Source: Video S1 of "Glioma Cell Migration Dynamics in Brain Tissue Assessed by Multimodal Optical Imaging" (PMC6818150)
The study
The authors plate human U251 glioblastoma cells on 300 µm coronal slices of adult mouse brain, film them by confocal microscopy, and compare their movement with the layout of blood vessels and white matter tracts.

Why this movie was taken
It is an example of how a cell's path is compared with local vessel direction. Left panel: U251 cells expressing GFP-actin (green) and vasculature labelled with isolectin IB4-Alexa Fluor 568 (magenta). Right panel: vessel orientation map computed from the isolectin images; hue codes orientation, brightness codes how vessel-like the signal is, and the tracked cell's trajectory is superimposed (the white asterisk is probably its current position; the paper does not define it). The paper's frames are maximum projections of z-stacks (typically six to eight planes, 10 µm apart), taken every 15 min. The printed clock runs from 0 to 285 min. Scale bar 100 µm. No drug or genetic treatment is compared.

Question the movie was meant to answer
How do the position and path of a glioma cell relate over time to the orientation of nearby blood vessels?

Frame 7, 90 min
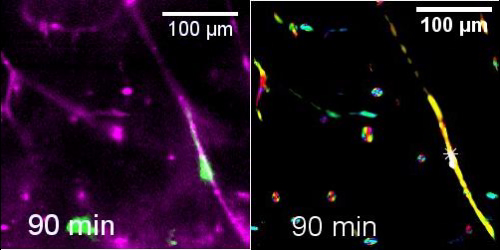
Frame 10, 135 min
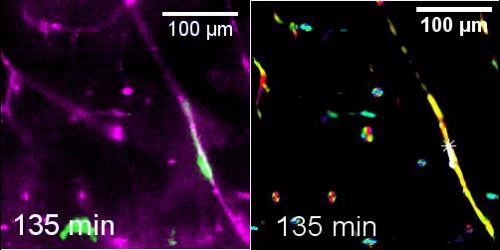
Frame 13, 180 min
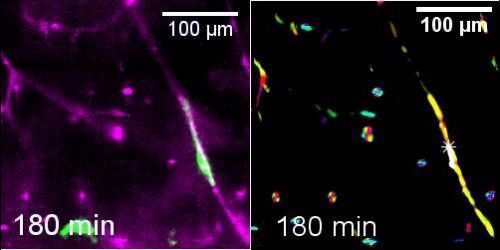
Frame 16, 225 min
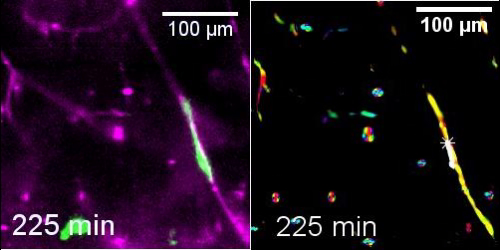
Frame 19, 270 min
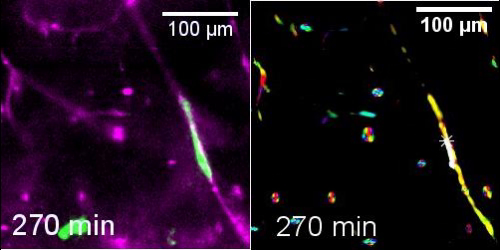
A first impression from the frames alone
The vessel wall, or a cell on it, is displaced several micrometres toward the glioma cell's rear. Seen: the spot creeps toward the cell from about 90 min, steps forward again at about 195 min, and ends about 5 µm from its starting place. The bright vessel landmark beside the leading process and the distant isolectin bodies stay nearly fixed, so whole-slice drift does not explain it. Established: glioma cells adhere to laminin-rich vascular matrix and pull through actomyosin. Inference: a single cell may drag its own vessel scaffold, so the track would be a mechanically compliant partner. The displacement is one-sided: the rear substrate moves in while the front substrate holds. This could mean the front is better anchored, the vessel there is stiffer, or forces are balanced over a larger area at the front. The main alternative is a pericyte, microglial cell or macrophage carrying the spot along the vessel.

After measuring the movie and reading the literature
Vessel spot shifts toward a glioma cell's rear
In one movie, a bright spot on a blood vessel just behind one stretching brain-tumour cell moved about 5 µm toward the cell and stayed there while other clear vessel marks held still, but the movie cannot show whether the vessel wall was pulled or a small body moved along it.

A U251 glioma cell lying on a brain capillary changes over about three hours from a rounded body to a long spindle. Just behind its rear sits a bright isolectin spot on the vessel. The first reader said that the spot creeps about 5 µm toward the cell and proposed that the cell drags its own track.

The tests that would settle the cause are missing. Behind the spot the wall has almost no texture, so stretch cannot be read; wall and attached cells share one label; nothing was cut or inhibited. Two substitute tests did not help. The strip behind the spot dims, but cell-free stretches dim as much by integrated signal, and a second feature ahead of it lies under the cell's green signal and does not step with the spot.

The motion itself is real, in one spot on one vessel. It starts at about 60-75 min, has small steps near 150 and 195 min, then holds. The shift is 5.3-5.6 µm along the vessel by two trackers and after affine drift removal, against a landmark residual of 0.9 µm rms. None of six other compact vessel marks moved more than 0.9 µm, including two beside the leading process. However, two of eight free isolectin bodies moved 5-7 µm, so labelled bodies here can move on their own. Some windows under the cell's process also appeared to shift 2-7 µm toward the rear; green overlap makes these unreadable, so a still front is shown only at two marks.

A thin GFP thread reaches the spot in five frames, which makes a pull plausible. But its brightness does not predict the steps, the spot does not follow the visible rear, and it does not recoil when the rear withdraws. I give wall pulling about 40%, a body moving on a fixed wall 35% and local tissue relaxation 20%.

The source paper already shows U251 cells deforming vessels, in other movies: six of eight pull at the front, and the rear vessel moves away (Fig. 5). Video S3 mostly shows that opposite rear motion and S4 is inconclusive, so neither of two usable movies clearly repeats this finding. The nearest later study, from the same group, reports front pulling in all but one of 22 observations and states that a rear pulls until it releases (PMC11082118). Another group showed glioma cells bending vessels through pericytes (PMC4102477). What is left is one possible hours-long example of an expected behaviour, with cause unproven.

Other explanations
(1) A small isolectin-positive body (pericyte, microglia, macrophage or debris) slides or is dragged on a fixed wall: about 35%. For: 2 of 8 off-vessel isolectin bodies move 5-7 µm; little motion 20-40 µm behind in 2D tracking; no recoil. IB4 can label microglia (established knowledge). Against: constant shape (6.6-7.9 µm wide), slow one-way axial motion, and 0 of 6 other on-vessel marks moving. Not excluded. (2) Local slice or tissue relaxation independent of the cell: about 20%. For: regional drift of 1-2 µm, and Methods state that tissue relaxation occurred and was corrected by affine StackReg. Against: affine correction leaves 5.6 µm on this one segment against 0.9 µm rms elsewhere. (3) Registration, focus, projection or display artefact: under 5%. Against: shift is about 25-30 times early tracking scatter, found by two trackers, no repeated frames. (4) GFP bleed-through: under 3%. Green at the spot falls to about 20 while magenta stays about 210-230.

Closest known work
Nearest: PMC6818150 (source, opened): same cells, slices and label, vessel deformation shown; differs in site (front pull, rear moving away) and time scale (16 min). PMC11082118 (passages opened): same group, 22 U251/PDX observations at the leading edge, 0-7 nm/s, mean 2.2 nm/s, all but one pulling; most cells are unattached or show no deformation. It states that the trailing edge pulls until its protrusions fail and then relaxes, and that an osmotic engine would push in front and pull behind, so rear pull is already predicted. PMC4102477 (passages opened): U87 cells pull vessels into grafts and bend segments through Cdc42-dependent flectopodia acting on pericytes; bending, not an axial shift behind one migrating cell. PMC8421408 (not opened, search listing): microglia at the capillary wall, relevant to rival 1. Left as new: one example of a vessel mark behind the cell moving toward it over about 2 h without return in the next 90 min.

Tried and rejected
Whole-slice drift and affine distortion (rejected). Repeated or spliced frames (none). GFP bleed-through as the spot (rejected). Wall dimming as evidence of stretch: dropped, cell-free stretches dim as much by integral. Co-motion of a second feature as evidence: dropped, in green overlap and not in step with the spot. Warp fits behind the spot: late rms 10.7 with no warp, 9.3 at best, too small to use. Strain map along the wall: failed; windows under the cell are contaminated and windows behind lack texture, with several tracks locking onto wrong features (e.g. y=221, 226, mid times). Coupling of steps to thread brightness or visible rear: none. Correlation with front extension (0.91) discounted, both are trends. Clear repeat in S3/S4: not found.

